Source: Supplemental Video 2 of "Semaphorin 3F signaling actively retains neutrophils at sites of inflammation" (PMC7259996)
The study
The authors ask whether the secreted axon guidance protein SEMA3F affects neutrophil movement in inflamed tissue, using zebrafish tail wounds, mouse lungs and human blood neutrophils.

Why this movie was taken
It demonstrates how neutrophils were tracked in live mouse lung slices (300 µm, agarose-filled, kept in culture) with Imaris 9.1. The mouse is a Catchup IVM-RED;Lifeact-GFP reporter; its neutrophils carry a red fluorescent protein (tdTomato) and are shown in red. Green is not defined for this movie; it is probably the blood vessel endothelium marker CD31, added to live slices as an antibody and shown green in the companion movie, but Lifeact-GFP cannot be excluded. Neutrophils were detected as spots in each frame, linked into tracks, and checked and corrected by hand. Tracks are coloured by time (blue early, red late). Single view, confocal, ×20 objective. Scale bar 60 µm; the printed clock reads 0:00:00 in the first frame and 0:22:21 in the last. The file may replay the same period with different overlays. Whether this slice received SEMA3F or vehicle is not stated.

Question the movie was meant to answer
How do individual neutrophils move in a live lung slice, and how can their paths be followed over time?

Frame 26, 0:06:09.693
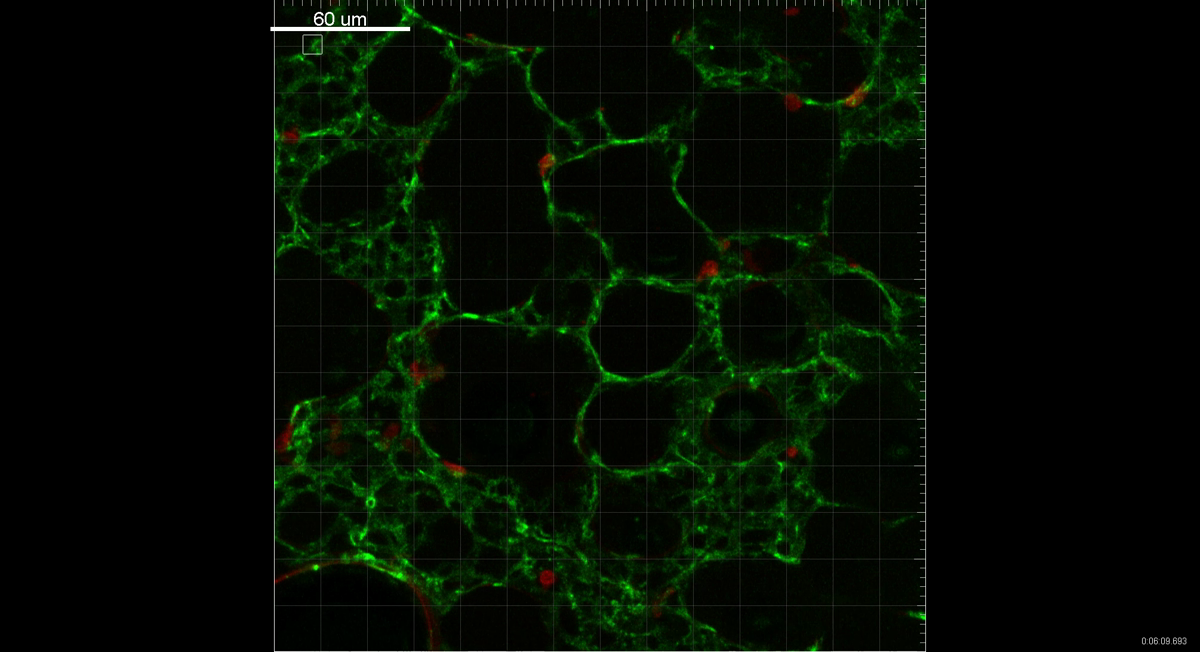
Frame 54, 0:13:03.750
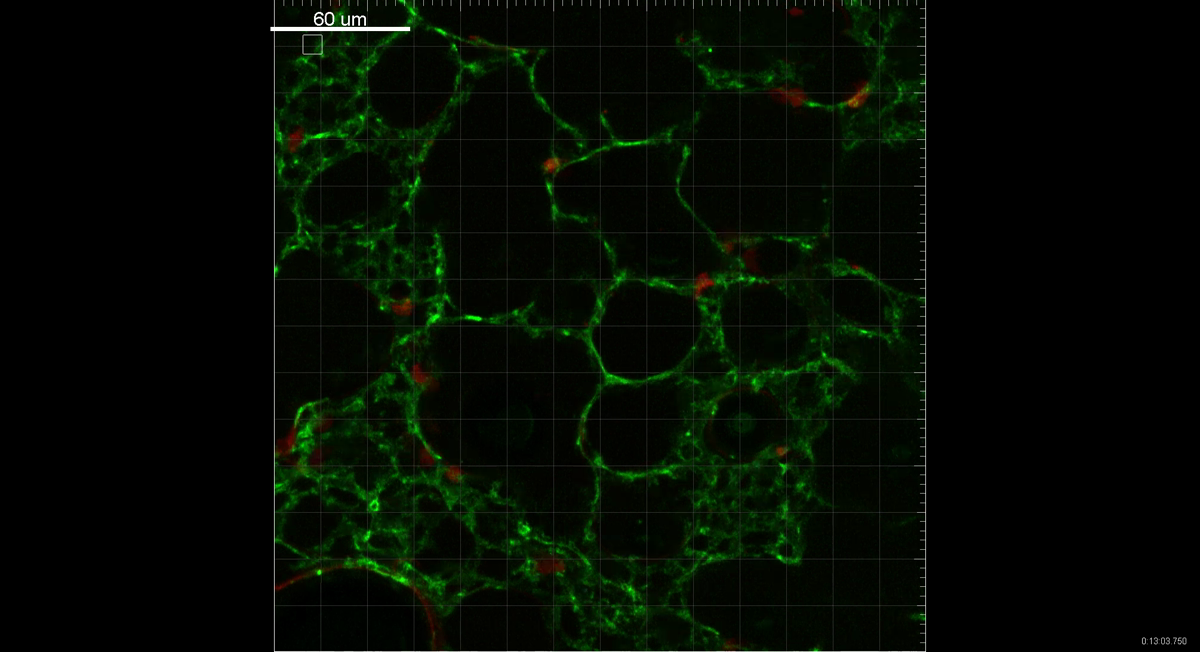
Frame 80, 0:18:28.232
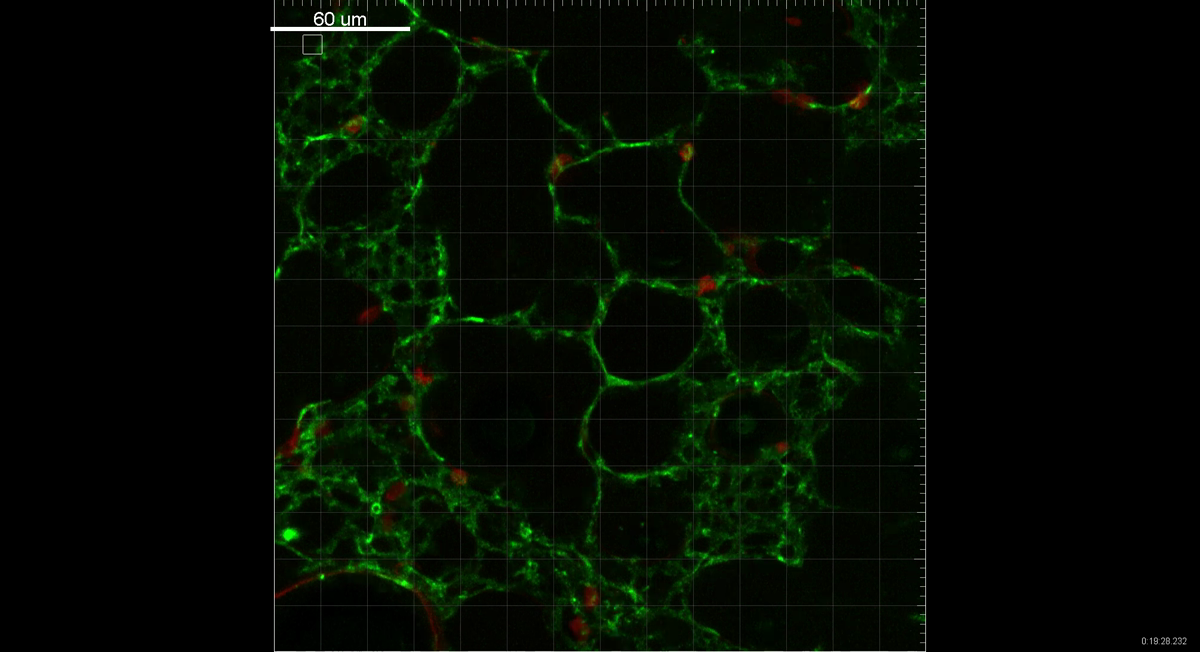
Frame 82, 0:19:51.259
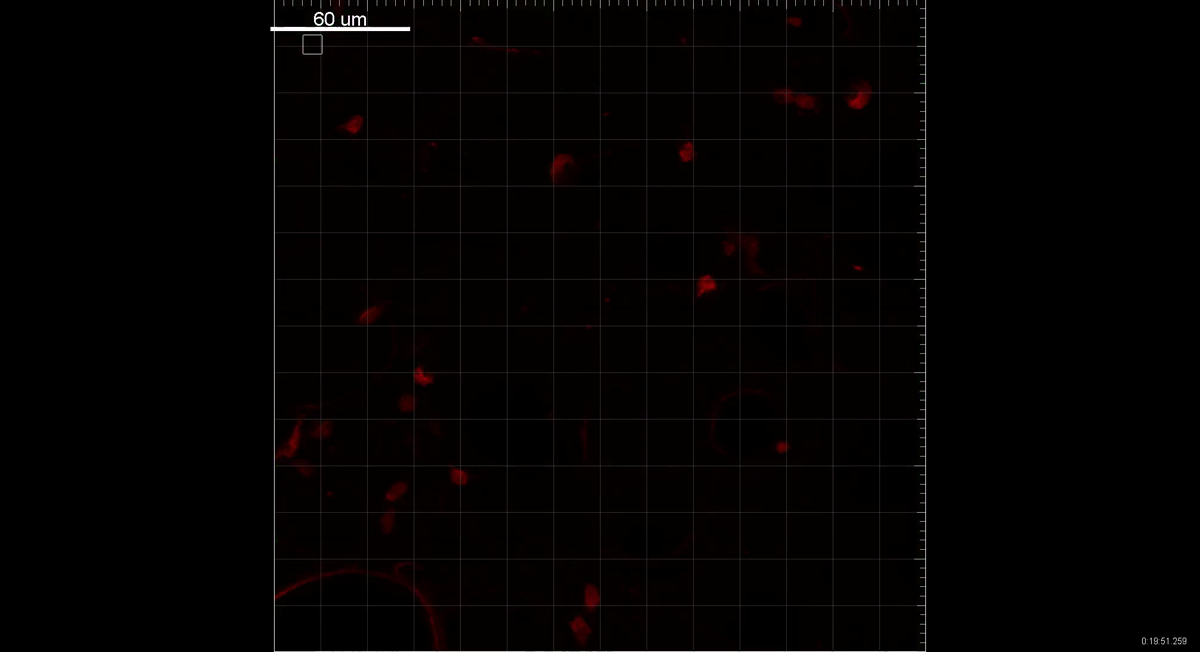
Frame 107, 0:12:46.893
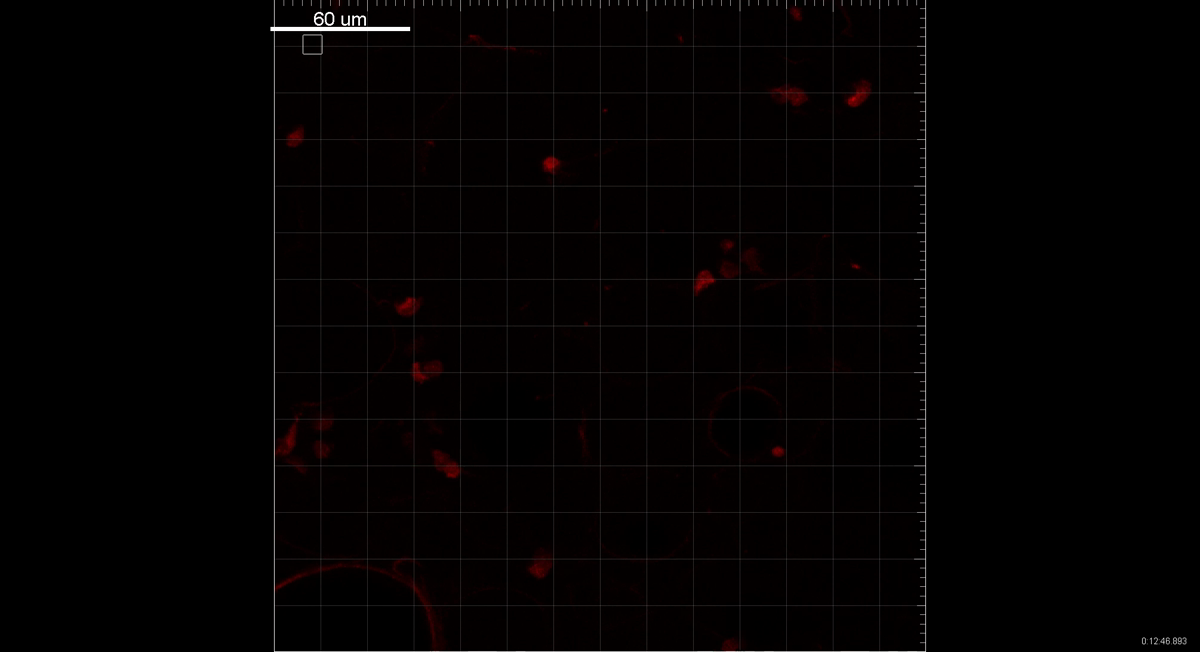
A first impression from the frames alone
A fixed green-channel spot flares while a neutrophil sits on it, then the neutrophil emerges on the far side. A small green spot already lies at the mesh border when the turning neutrophil arrives (frames 51-57). At 15:02-16:30 (frames 62-68) it looks much brighter, almost ring-like, inside the neutrophil outline. By about 18:00 the neutrophil has moved on toward the dark space and a smaller spot remains in place. Notes 3 and 4 used the staying-behind spot only to argue against uptake; its transient brightening is unexplained. It is known from other work that CD31 concentrates around leukocytes crossing endothelium and that actin gathers at squeeze points. I infer a possible crossing or squeezing site. Simple summation of neutrophil green signal with a pre-existing bright spot is the main alternative.

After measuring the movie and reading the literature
One lung-wall spot brightens while a neutrophil passes
In one live mouse lung slice, one small bright spot at the edge of a lung wall (1 of 14 such spots overlapped by red neutrophil signal) became about 30% brighter for about three minutes while a neutrophil overlapped it and then faded; the cause cannot be told from this flattened movie.

The cause of this brightening cannot be settled here: the movie is a projection without depth, and its two colours do not separate endothelium from actin. What can be settled is whether the spot changes.

It does, once. A neutrophil reaches the edge of a face-on septal mesh, overlaps a small green knot for about three minutes, and then lies in the adjacent dark space. The 81 green frames hold 20 real time points about 59 s apart. Mean green in the spot was 80-86 at seven time points before arrival, 102-109 at three with the cell on it, then 90, 83 and 76. None of 187 cell-free bright spots changed as much at the same times, though one of 1,496 windows across the movie did. The colour picture exaggerates the change through red overlap, and the ring was there before the cell.

It is not a general effect of neutrophils. Of 14 bright spots overlapped by red, only this one clearly passed a ratio of 1.2, three reached 1.1, and eight dimmed. A second cell straddling another septum in the same minutes gave a weaker rise that persisted when no red lay on the spot, so it is not a clean repeat. The other movie is fixed tissue.

The first reader's alternative, summation, does poorly: the same cell added nothing over septum and only 2-3 grey levels over dark space. Video colour leakage also fails in simulation. I tested whether stain was simply bunched sideways. The adjacent rings did not lose matching signal, and the spot narrowed and shifted mostly after the bright phase, so that is not supported. A tilt or lift into the imaged depth remains my leading guess (about 35%, untested). Green on part of the neutrophil (25%) and gathering of endothelial CD31 or actin (15%) remain open. Crossing, contact and airspace are inferences.

The Methods list Alexa 647 anti-CD31 in live slices, which fits the pattern, but the movie legend does not define green. Figure 6, Figure 4 and Supplemental Figure 10 plot speed, straightness or position, not this. The nearest result I opened is neutrophil passage through transient PECAM-1 junction pores in cremaster venules; PECAM-1-rich exit protrusions are also known. What is left as new is one brightening lung spot of unknown cause, a modest lead. Fast z-stacks with separate labels would decide.

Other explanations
1. Green concentrated on one part of the neutrophil (its CD31, bound antibody, or actin): about 25%. For: extra green lies within the cell's outline, in the inner 4.5 px; CD31 gathers at the uropod of migrating human neutrophils (PMC10431918). Against: no bright patch leaves with the cell. Not testable further without z.
2. Active gathering of endothelial CD31 or actin: about 15%. For: total green rises without loss from the adjacent rings; location, timing, reversal. Against: marker undefined in this movie; only 1 of 14 overlaps rises strongly and 8 fall; at the second passage the rise persists at a time point without red on the spot.
3. Uniform summation of the cell's own green, or crosstalk from red: about 10%. Against: the same cell changed green by -0.1 to +0.1 over septum (frames 47-56) and +1.9 to +3.3 over dark space (frames 71-80); the spot needs dG/R 0.42, roughly ten times more.
4. Chance fluctuation selected after viewing: about 10%. 0 of 187 time-matched controls, 1 of 1,496 windows overall; one of 14 overlaps.
5. Video artefact: under 5%. Adding red and 4:2:0 subsampling gave green 95.7 against 95.9; repeats within a time point agree within about 2.5 grey levels; whole-field green is flat.

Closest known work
Nearest, PMC8459396 (passages opened): intravital mouse cremaster, Alexa 647 anti-PECAM-1; neutrophils pass through transient pores in labelled endothelial junctions, sometimes repeatedly at one place. Same: live tissue, fixed endothelial site, passing neutrophil, same kind of label. Differs: a pore opens rather than a spot brightening, and in venules. What is left as new is only a transient brightening at one lung septal spot, cause unknown.
PMC8437435 (passages opened): PECAM-1-positive junctional protrusions act as neutrophil exit hotspots; PECAM-1-rich protrusions surround adherent neutrophils in cremaster. Differs: not lung; no time course of brightness in the passages read.
PMC7888707 (passages opened): L-selectin and PECAM-1 co-cluster in cis on crossing neutrophils in vitro.
PMC10431918 (passages opened): CD31 gathers at the neutrophil uropod; supports rival 1.
PMC11196655 (abstract only): intravital 3D diapedesis in cremaster and omentum.
Searches found no report of septal PECAM-1 brightening during neutrophil passage in lung.

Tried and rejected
Measurements against my readings, and dropped ideas:
- Sideways bunching of stain: tested by ring sums, not supported. My earlier support from narrowing and displacement is withdrawn, because both mainly followed the bright phase.
- General neutrophil effect on green: rejected; 8 of 14 overlapped spots fell, median 0.98.
- Second passage (x=405, y=481) as a replicate: disc means 71-73 before, 87 with the cell, 83 with no red on it, 76-77 with it again, then 57-60; earlier baseline 65-80. Not a clean repeat.
- Early drift of the target without any cell, 70 to 84.
- Codec colour leakage and uniform summation: tested, not supported.
- Treating 25 groups as time points: replaced by 20.
- Lifeact-GFP as the green label: weakened because this neutrophil adds almost no green, only if it should be expressed there; not excluded.
- First crop missed the site. The replay after frame 82 has no green.

